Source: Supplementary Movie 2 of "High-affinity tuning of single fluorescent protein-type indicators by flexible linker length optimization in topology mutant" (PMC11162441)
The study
The authors engineer single-fluorescent-protein calcium indicators by changing how the sensor parts are joined and the linker length, then test them in purified form and in living cells, including the social amoeba Dictyostelium discoideum.

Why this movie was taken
It tests CaMPARI-nano as a label for signalling cells. A population of nutrient-starved Dictyostelium cells expressing CaMPARI-nano, without a reference marker, is on non-nutrient agar, where cells signal spontaneously through secreted cAMP. Green is the unconverted indicator, which dims when calcium rises. Violet light (405 nm, 300 mW per square cm, 5 s), applied to the whole population, irreversibly converts indicator to a red form; CaMPARI-type indicators are designed to convert more when calcium is high. Magenta is presumably this red form. The time and number of light exposures in the movie are not stated. Single confocal view; the clock, read as min:s, runs from 00:00 to 36:45, about 15 s per frame. No scale bar is visible in the frames checked.

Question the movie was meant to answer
How do the green and red signals change across the population before and after the violet light, and where?

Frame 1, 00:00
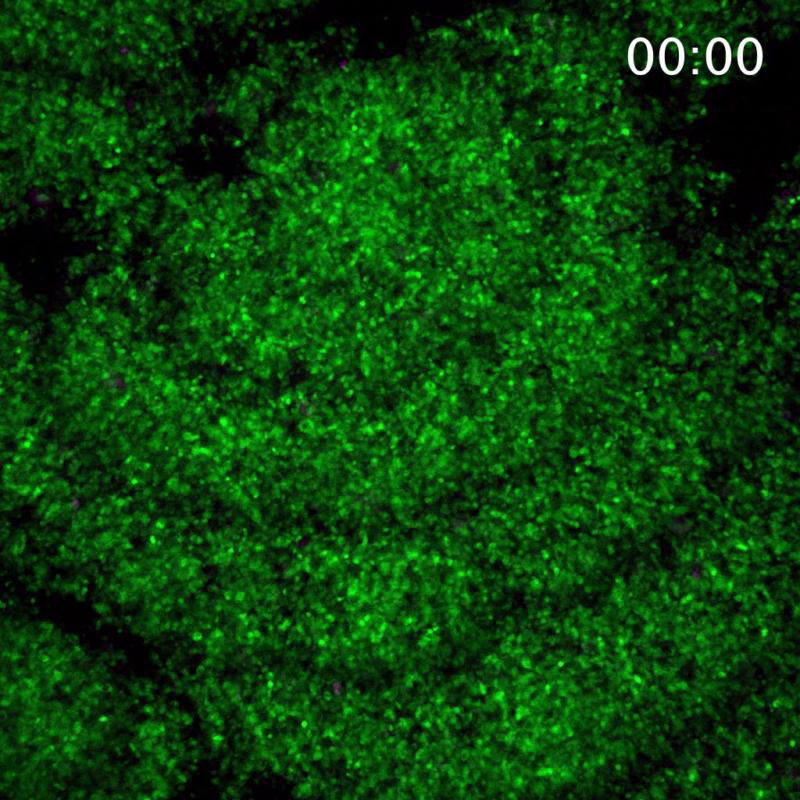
Starved Dictyostelium cells are packed into a nearly continuous lawn on the agar, broken by a few cell-free gaps, and have not yet gathered into streams or mounds. In this organism, starvation is known to switch cells from feeding to signalling. A cell that senses cAMP at its surface receptors makes and secretes more, then adapts while phosphodiesterase clears the signal. This relay sends waves through the population every several minutes and guides cells toward aggregation centres. Each cAMP pulse also briefly raises cytosolic calcium, largely by influx that needs the channel IplA.

CaMPARI-nano reports that calcium in two ways: the unconverted form dims reversibly as calcium rises, so a wave should pass as a dark band, and violet light should leave a lasting converted mark, strongest in cells with high calcium at that moment.

Now most cells carry bright unconverted indicator, and the converted form is almost absent; the few faint specks are probably autofluorescence or debris. The population therefore looks essentially unmarked. Broad brighter and dimmer patches could reflect calcium, but uneven cell density, expression or focus would look the same in one frame. Only patches that dim, recover and travel across the cells would reveal signalling.

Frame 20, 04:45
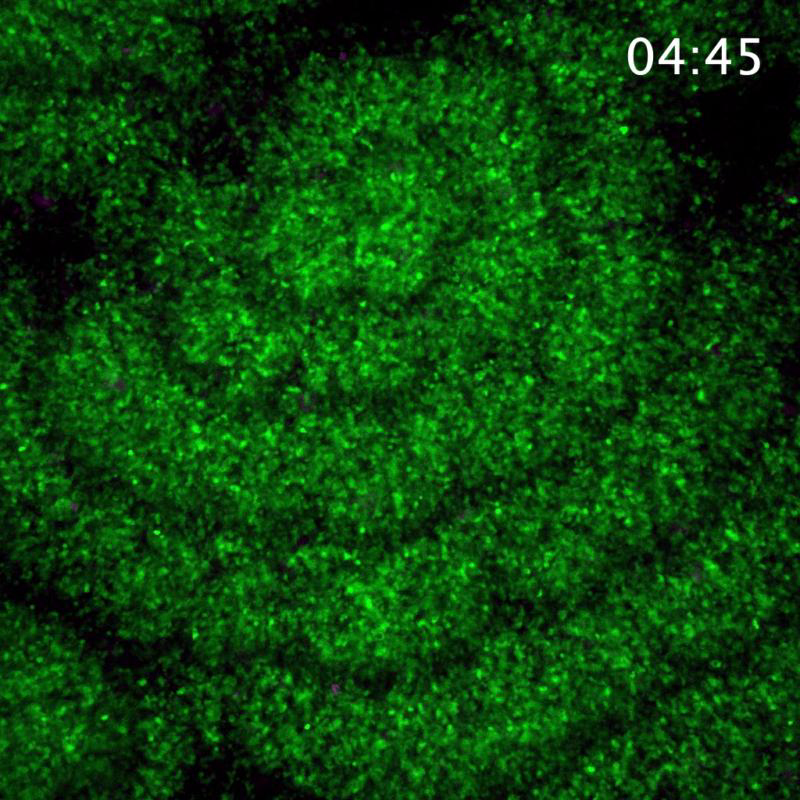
The starved cells are already relaying a signal: curved bands in which CaMPARI-nano dims sweep outward through the lawn from a region in its upper middle, and cells brighten again once a band passes. This meets the earlier test, so part of the patchiness at 00:00 was signalling, although the lasting gaps are still cell-free agar. The dimming probably marks a brief calcium rise triggered by each cAMP wave. Cell-shape changes as waves pass could add to it, with no reference marker to correct for them.

Several bands follow one another, and each reaches its predecessor's former position after about 4 min 15 s. In other work, early-aggregation calcium waves repeat about every 5 minutes (PMC9300675). The cells largely hold their positions, so the signal is travelling rather than the cells.

The source is a rotating spiral. Once each place is compared with its own average brightness, a single dim arm is seen to curl into the core from about 01:15, and its inner tip turns counterclockwise: along the lower side by 02:00, at the right by 03:00, and over the top to the left again by 04:45 to 05:00. A wave that keeps re-entering recovered cells needs no pacemaker, so its turning time, limited by recovery, sets the cycle.

Converted indicator remains almost absent, so there is no sign yet of violet marking.

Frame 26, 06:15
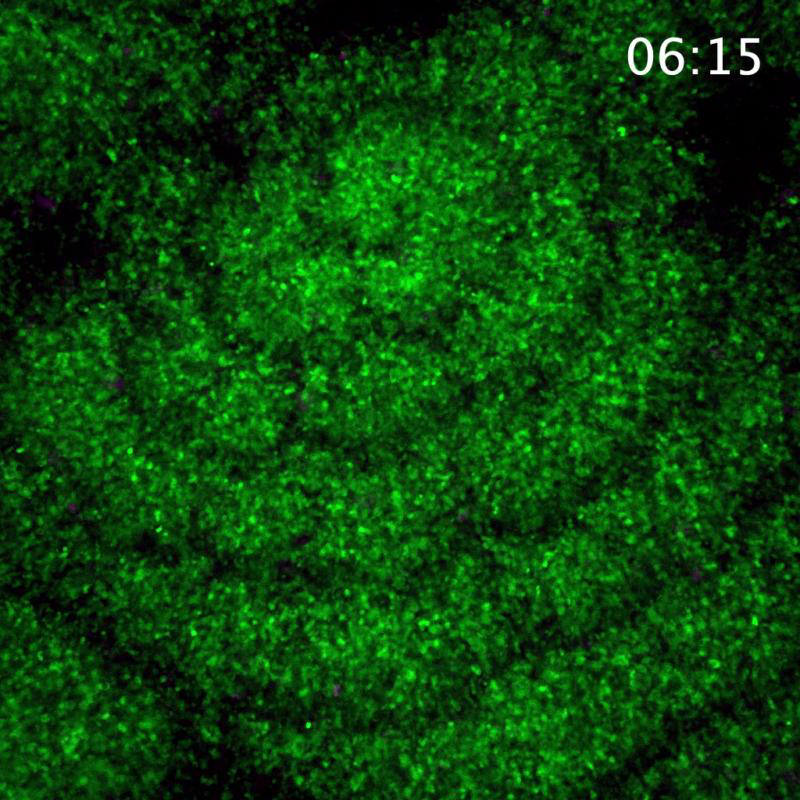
The starved lawn keeps relaying because the spiral arm keeps turning. At 04:45 its tip lies on the upper left of the core; by 05:30 it hooks down the left side, and by 06:15 it runs along the lower side, which appears as the dim notch between two bright patches. Cells in the core therefore fire in sequence around a loop, each probably just after it recovers from the previous pass, rather than a resting core starting a fresh pulse.

Farther out, the older dim bands advance through the lawn, covering about a third of their spacing in 90 seconds, which agrees with the cycle of about 4 min 15 s and with the third of a turn made by the tip. Cells behind each band regain brightness, as expected if calcium is pumped or buffered back down while they adapt to cAMP.

The agreement between tip rotation and band advance ties the outer waves to the spiral. Cells still show no clear gathering, and converted indicator remains almost absent, so nothing yet indicates violet marking.

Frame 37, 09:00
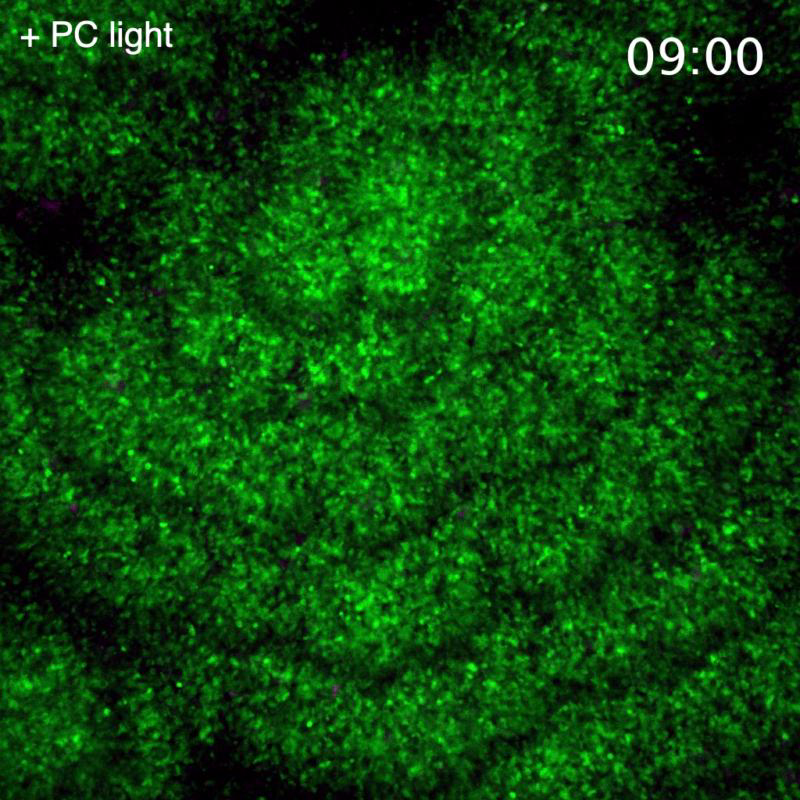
The spiral is still turning when the violet-light label appears at 09:00, so the marking pulse reaches cells in every phase of the calcium cycle. The tip passes from the lower side of the core at 06:15 to the right by about 07:00, the upper right by 07:30, and over the top by 08:30. By 09:00 the arm curls over the bright central cells to end as a hook on their left, while its outer part curves around their lower side. That is about two-thirds of a turn, and the outer bands move about two-thirds of their spacing, as expected if the arm feeds them. In the core the dim arm is present throughout, so there is no pause between pulses there.

Converted CaMPARI-nano has not visibly increased and the unconverted form has not dropped, so this frame was probably taken before the exposure took effect. Because 5 s is short beside a cycle of several minutes, the light should capture a near-snapshot. If dimming reports calcium, cells in the spiral arm and its outer bands should carry the most converted indicator, while truly cell-free gaps should stay blank. Cells in the bright zones may still convert somewhat.

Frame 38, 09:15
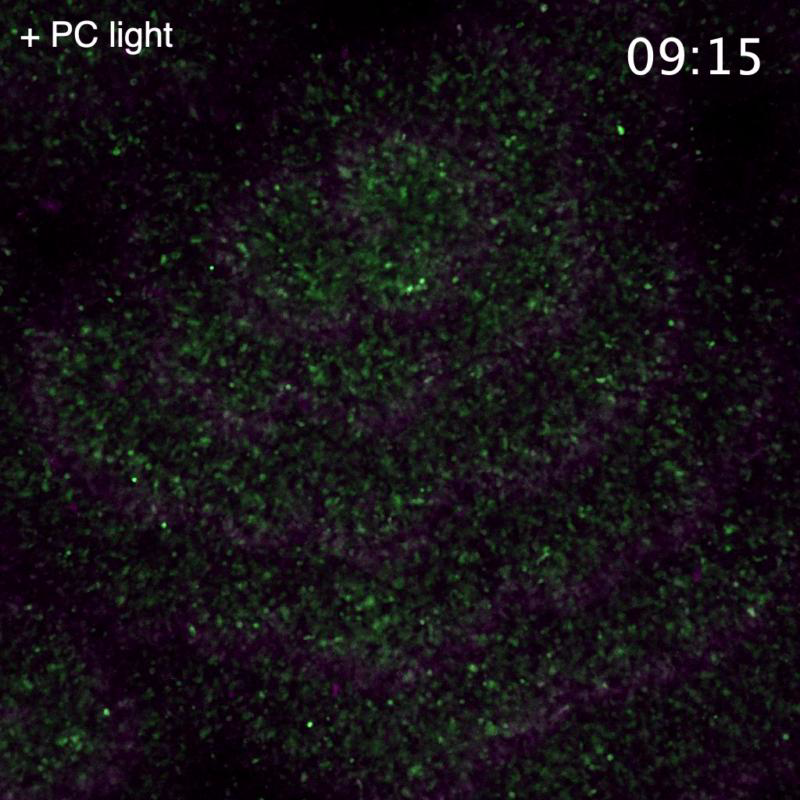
The violet pulse has written the calcium wave pattern into the cells. In 15 s, converted CaMPARI-nano has appeared as nested curved bands, including an arc below the bright central group, in the places where the unconverted form was dimmest at 09:00: the marked cells were then about half as bright as those between bands. This meets the prediction and strengthens the reading of the dim bands as high calcium, because cell-shape change alone would not readily raise conversion there. Cells between bands still convert, gaining roughly 60% as much, and the large upper-right gap stays nearly blank.

Unconverted indicator also drops by about three-quarters across the whole lawn, marked and unmarked cells alike, so this is not a travelling wave. The loss exceeds the roughly one-half dimming of a passing wave. Conversion uses some protein up and bleaching is possible. A temporary dark state could contribute, although brief violet pulses have been used to switch related CaMPARIs to their bright state (PMC6202339). A light-triggered calcium rise in every cell is another candidate. Later recovery would favour a reversible cause. Whether cells keep relaying cannot be judged yet; if they do, new dim bands should move on while the converted marks stay with their cells.

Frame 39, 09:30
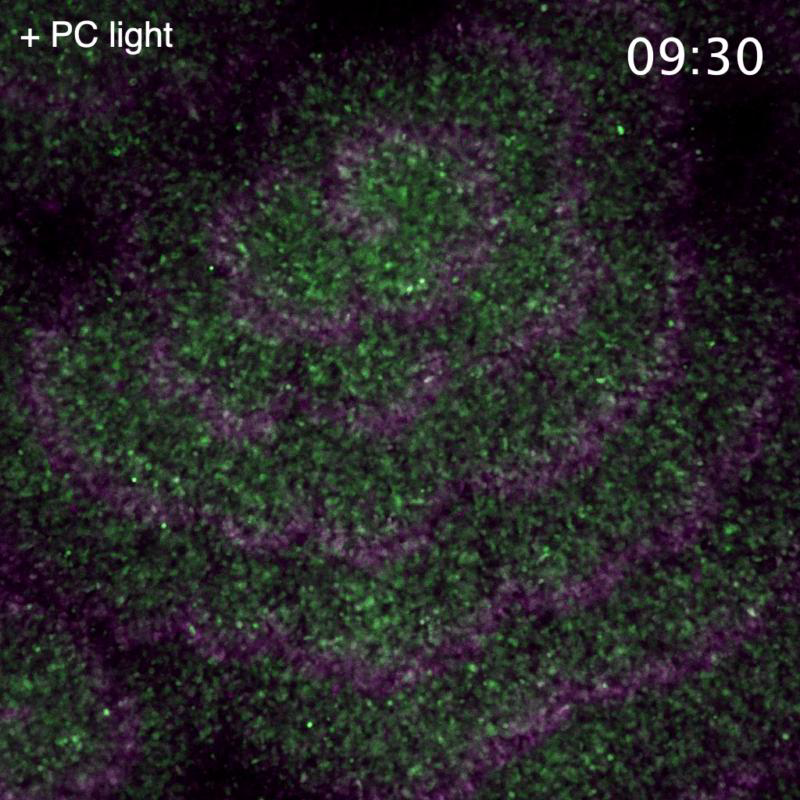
The violet-marked cells now show the wave pattern much more clearly. Converted CaMPARI-nano strengthens along the same nested bands, while cells between them carry roughly 60% as much, so the mark is graded rather than all-or-none. The label is still on, so a further exposure could have added conversion. Alternatively, the converted form may be brightening as calcium falls, if it too dims when calcium-bound, or as it leaves a temporary dark state.

Unconverted indicator more than doubles across the lawn within the same 15 s. That is too fast for new synthesis, so much of the earlier loss was reversible, through dark-state recovery or a passing light-triggered calcium rise. Both forms rising together fits a cause that acts on both.

In the core, the marked cells form a band that curls around the upper group and ends in a hook inside it, while its outer part sweeps around the lower side. This is the rotating spiral arm caught in place at the moment of the light. The marks have not visibly shifted, but 15 s is too short to tell whether new waves are leaving them behind.

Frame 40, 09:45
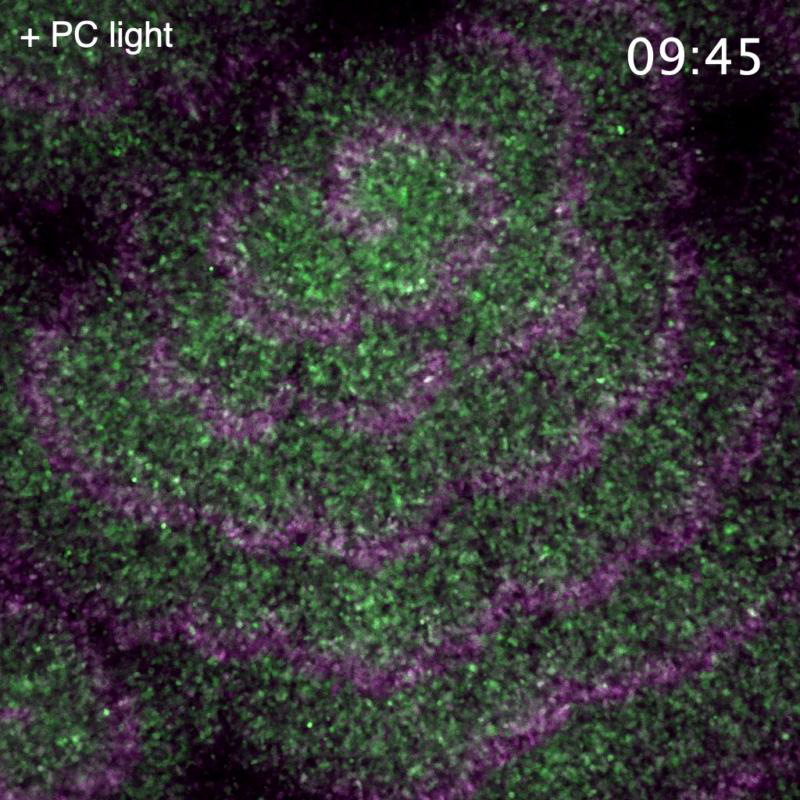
The converted CaMPARI-nano mark keeps strengthening in the same cells, so the spiral and its nested outer bands now stand out as a record of which cells were high in calcium during the violet light. Cells between the bands gain converted signal in proportion, staying at roughly 60% of the marked cells above background. They were not strongly dimmed at 09:00, so this fits substantial conversion at resting or falling calcium.

Unconverted indicator keeps recovering across the lawn and is back to about four-fifths of its average before the light. Because both forms brighten together, recovery of existing protein, as calcium falls or a dark state relaxes, explains the change better than a large new round of conversion, although it could hide some further loss while the label remains on.

The hook and the outer bands hold their positions. At the earlier pace, a live wave would have advanced about a tenth of its spacing since 09:15, so this hints that the mark is staying with its cells. No new dim band has clearly separated from it yet, so continued relay remains unproven.

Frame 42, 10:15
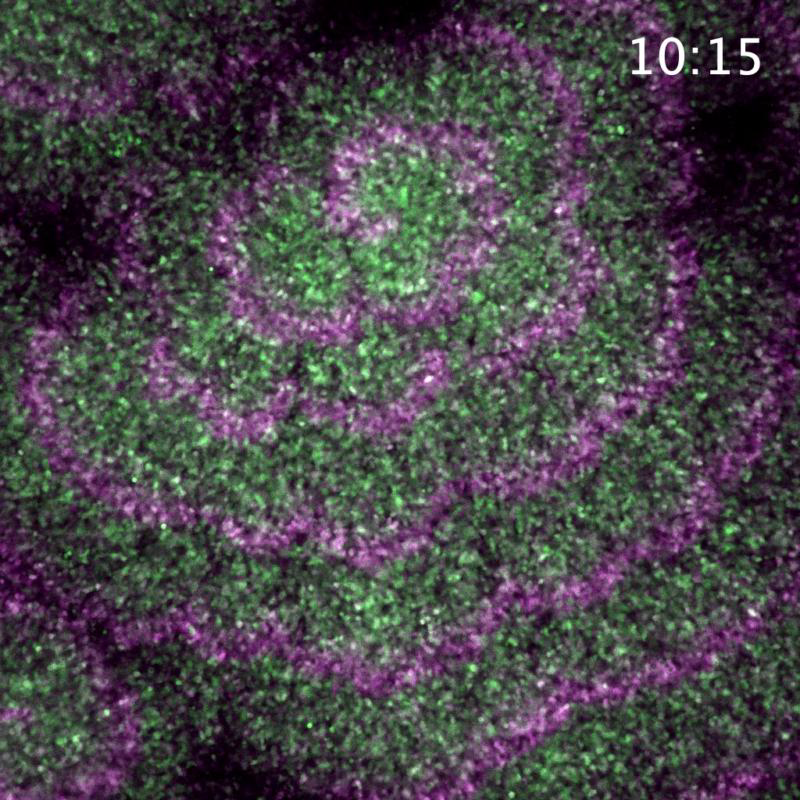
The violet-marked cells now hold a stable record of the wave while their converted CaMPARI-nano keeps brightening. The hook, spiral arm and outer bands stay in place a full minute after the marks appeared, when a live wave should have moved about a quarter of its spacing. That makes it much more likely that the mark stays with the cells that had high calcium during the exposure.

The lawn's unconverted indicator has meanwhile returned to its average before the light, only a minute after falling by three-quarters. Most of that loss was therefore reversible rather than bleaching. The return is faster than after a natural wave, where cells take about 50 s to recover half their signal, so either a dark state relaxed or a light-triggered calcium rise cleared quickly. The marked cells are brighter again after the light label has gone, which favours already converted protein regaining brightness for the same reason, though the label need not track the exposure exactly.

Cells between bands also gain converted signal, and many now show both forms, as expected from partial conversion at lower calcium. No new dim band can yet be separated from the marks, so the cells may still be relaying, or the light may have disturbed the rhythm.

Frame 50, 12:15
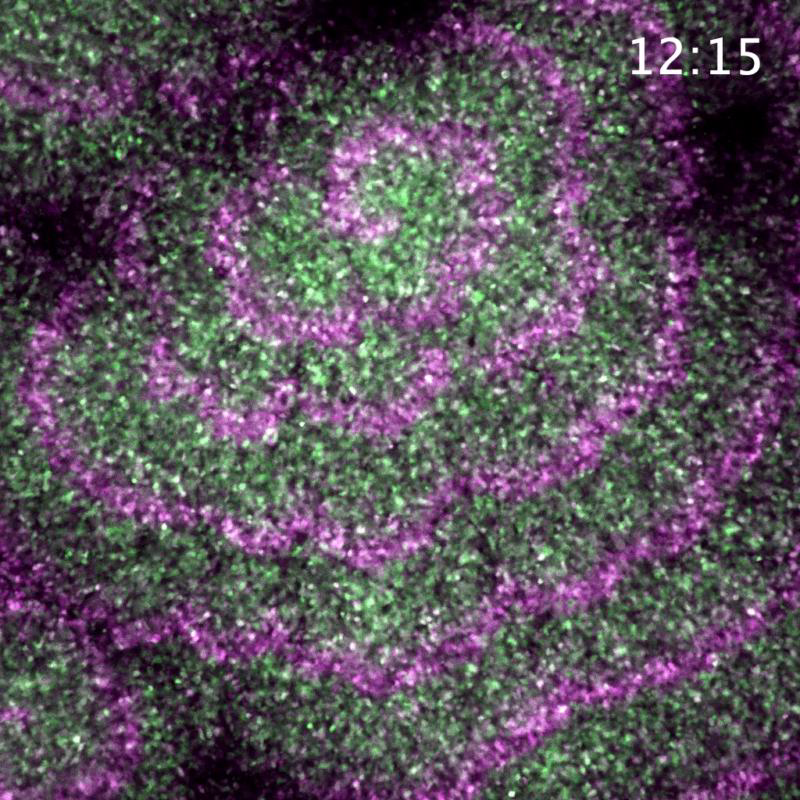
The marked cells are keeping their record while the lawn shows no new travelling calcium wave. It is now 3 minutes since the marks appeared, when a live wave should have covered roughly two-thirds to three-quarters of its spacing, yet the hook, arm and outer bands remain in place with little blurring. This firmly supports marks that stay with their cells, and means those cells have mixed or migrated very little.

Converted CaMPARI-nano brightens by about a quarter over the interval, most of it by 11:15, as expected if an already converted pool is finishing its recovery or maturation. The unconverted form levels off slightly above its average before the light, so bleaching cost the lawn little.

Cells between the marks still carry plenty of unconverted indicator, so a strong wave crossing them should show as a moving dim band. None appears. A small group near the core dims by 10 to 15% in the converted form around 11:15 to 11:30 and largely recovers by 12:15, and another patch below and to the right of the core dims faintly at 12:15. The first patch recovers without spreading, so these may be cells firing without recruiting neighbours. The light may have pushed many cells into a refractory state together, halting relay. Renewed bands after recovery would favour a temporary pause.

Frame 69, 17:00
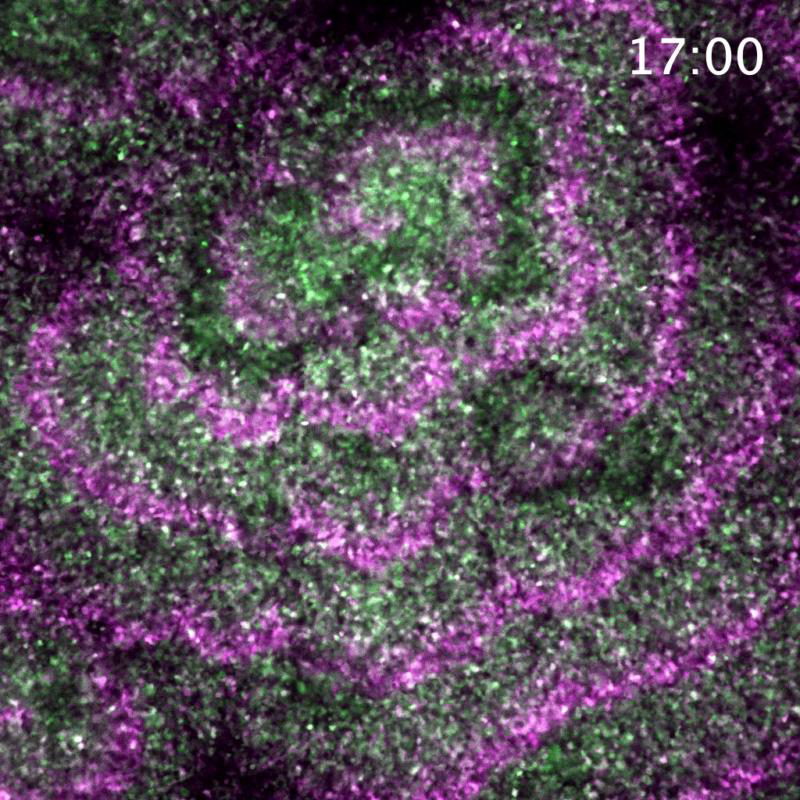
The starved cells have resumed relaying, so the halt after the violet light was temporary. First come false starts: small groups dim in the lower lawn at 13:30 and right of the core at 14:00, then recover without spreading, as if their neighbours were still refractory. From about 14:30, cells on both sides of the core hook dim and this time the dimming spreads; by 15:30 these are two clear patches. A separate focus below and to the right of the core begins at about 14:45, and more open in the lower lawn, left and upper left from about 15:30 onward. By 17:00 the lower-right focus is an expanding ring, and a dim front surrounds most of the core.

Cells in these fronts lose signal from converted CaMPARI-nano especially strongly, then partly regain it behind them: the hook fades by 16:15 and is returning at 17:00 in the same place. This supports reversible dimming of the converted form by calcium, not loss of the mark. Where the new ring crosses an old band, live wave and record now clearly separate.

Many separate origins have replaced the rotating arm. This suggests that the light reset many cells together, erasing the spiral, and that the earliest to recover became new pacemakers. Whether a spiral will re-form is unclear.

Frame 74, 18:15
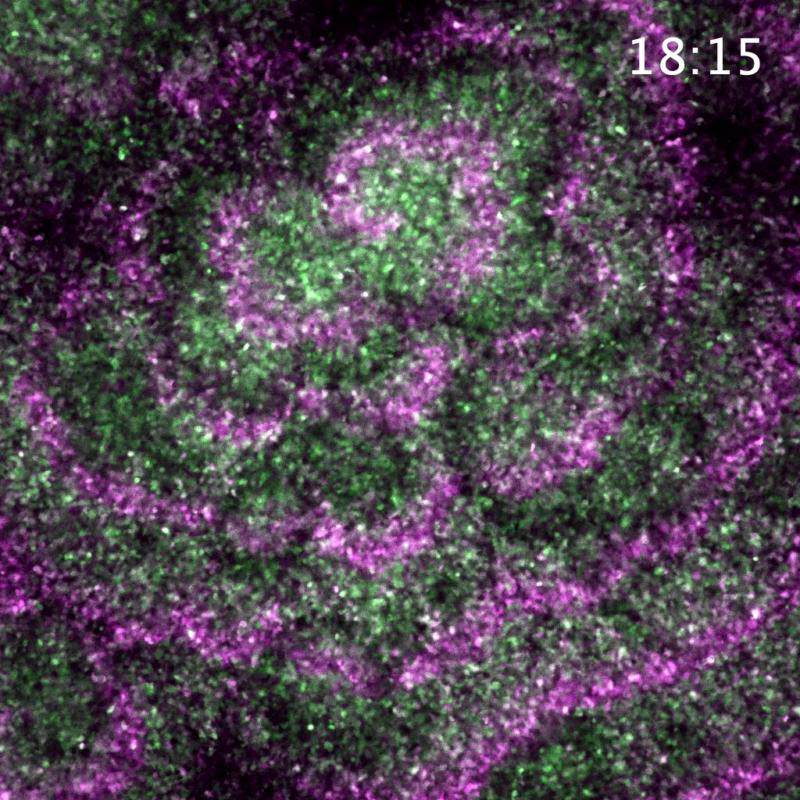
The starved cells are now relaying from several places at once, and the fronts are spreading into one another. The front around the core moves outward, and the last bright cells at the core's lower edge dim between 17:15 and 18:00, probably as its two flanks meet. The ring from the lower-right focus widens, while dim patches grow below the core and in the lawn to its left. By 18:15 several dim zones join. Colliding cAMP waves normally cancel because both run into refractory cells, so these fronts probably end where they meet.

Converted CaMPARI-nano tracks each passage: the first old band right of the core and the left side of the outer band fade as fronts reach them, whereas the hook returns almost fully in its original place. This strengthens the case for reversible calcium dimming of a lasting mark.

The fronts still look like competing pacemaker rings, with no clear rotating arm yet.

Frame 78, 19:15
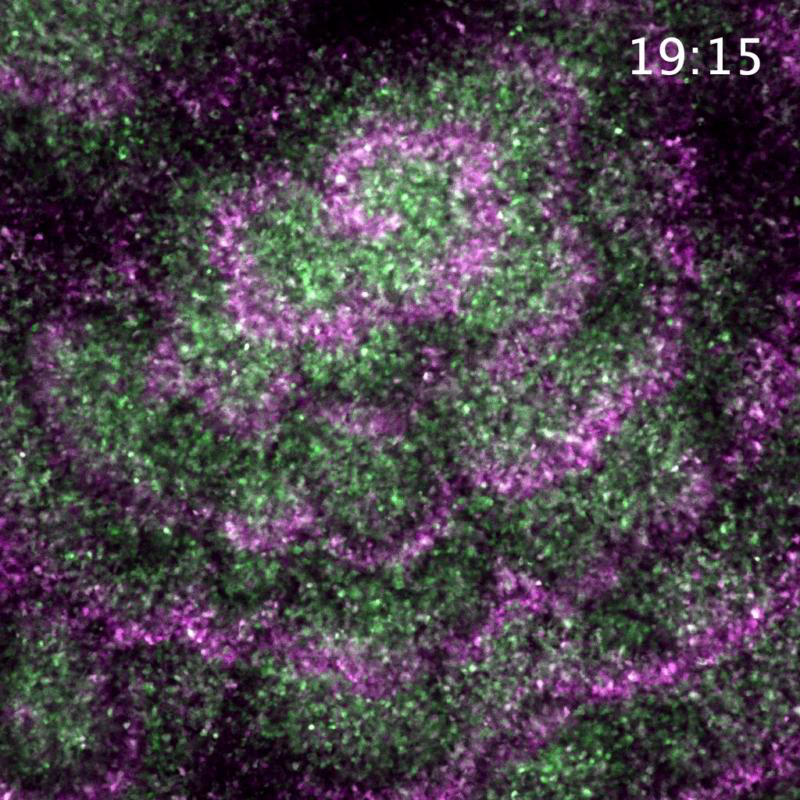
The starved cells are carrying the new fronts outward into the parts of the lawn that had not yet fired, and neighbouring fronts are closing on each other. Below the core, a patch of violet-marked cells is squeezed from both sides to a narrow strip by 19:00 and has nearly faded by 19:15. No front visibly emerges beyond it, which supports the mutual cancellation suggested earlier. Farther down, the marked arc thins and dims, and a pointed remnant of bright marked cells persists to its right, a shape expected between two converging fronts.

Behind the fronts, calcium is probably returning to rest. Converted CaMPARI-nano brightens again in the old band to the lower right of the core, and the first band right of the core begins to reappear, both near their original places. Meanwhile the outer bands dim on the left and lower right as the fronts arrive.

The core stays bright in both forms, with its hook restored. Its cells show no second pulse yet, so whether the core will pace the next wave or a spiral will re-form remains open.

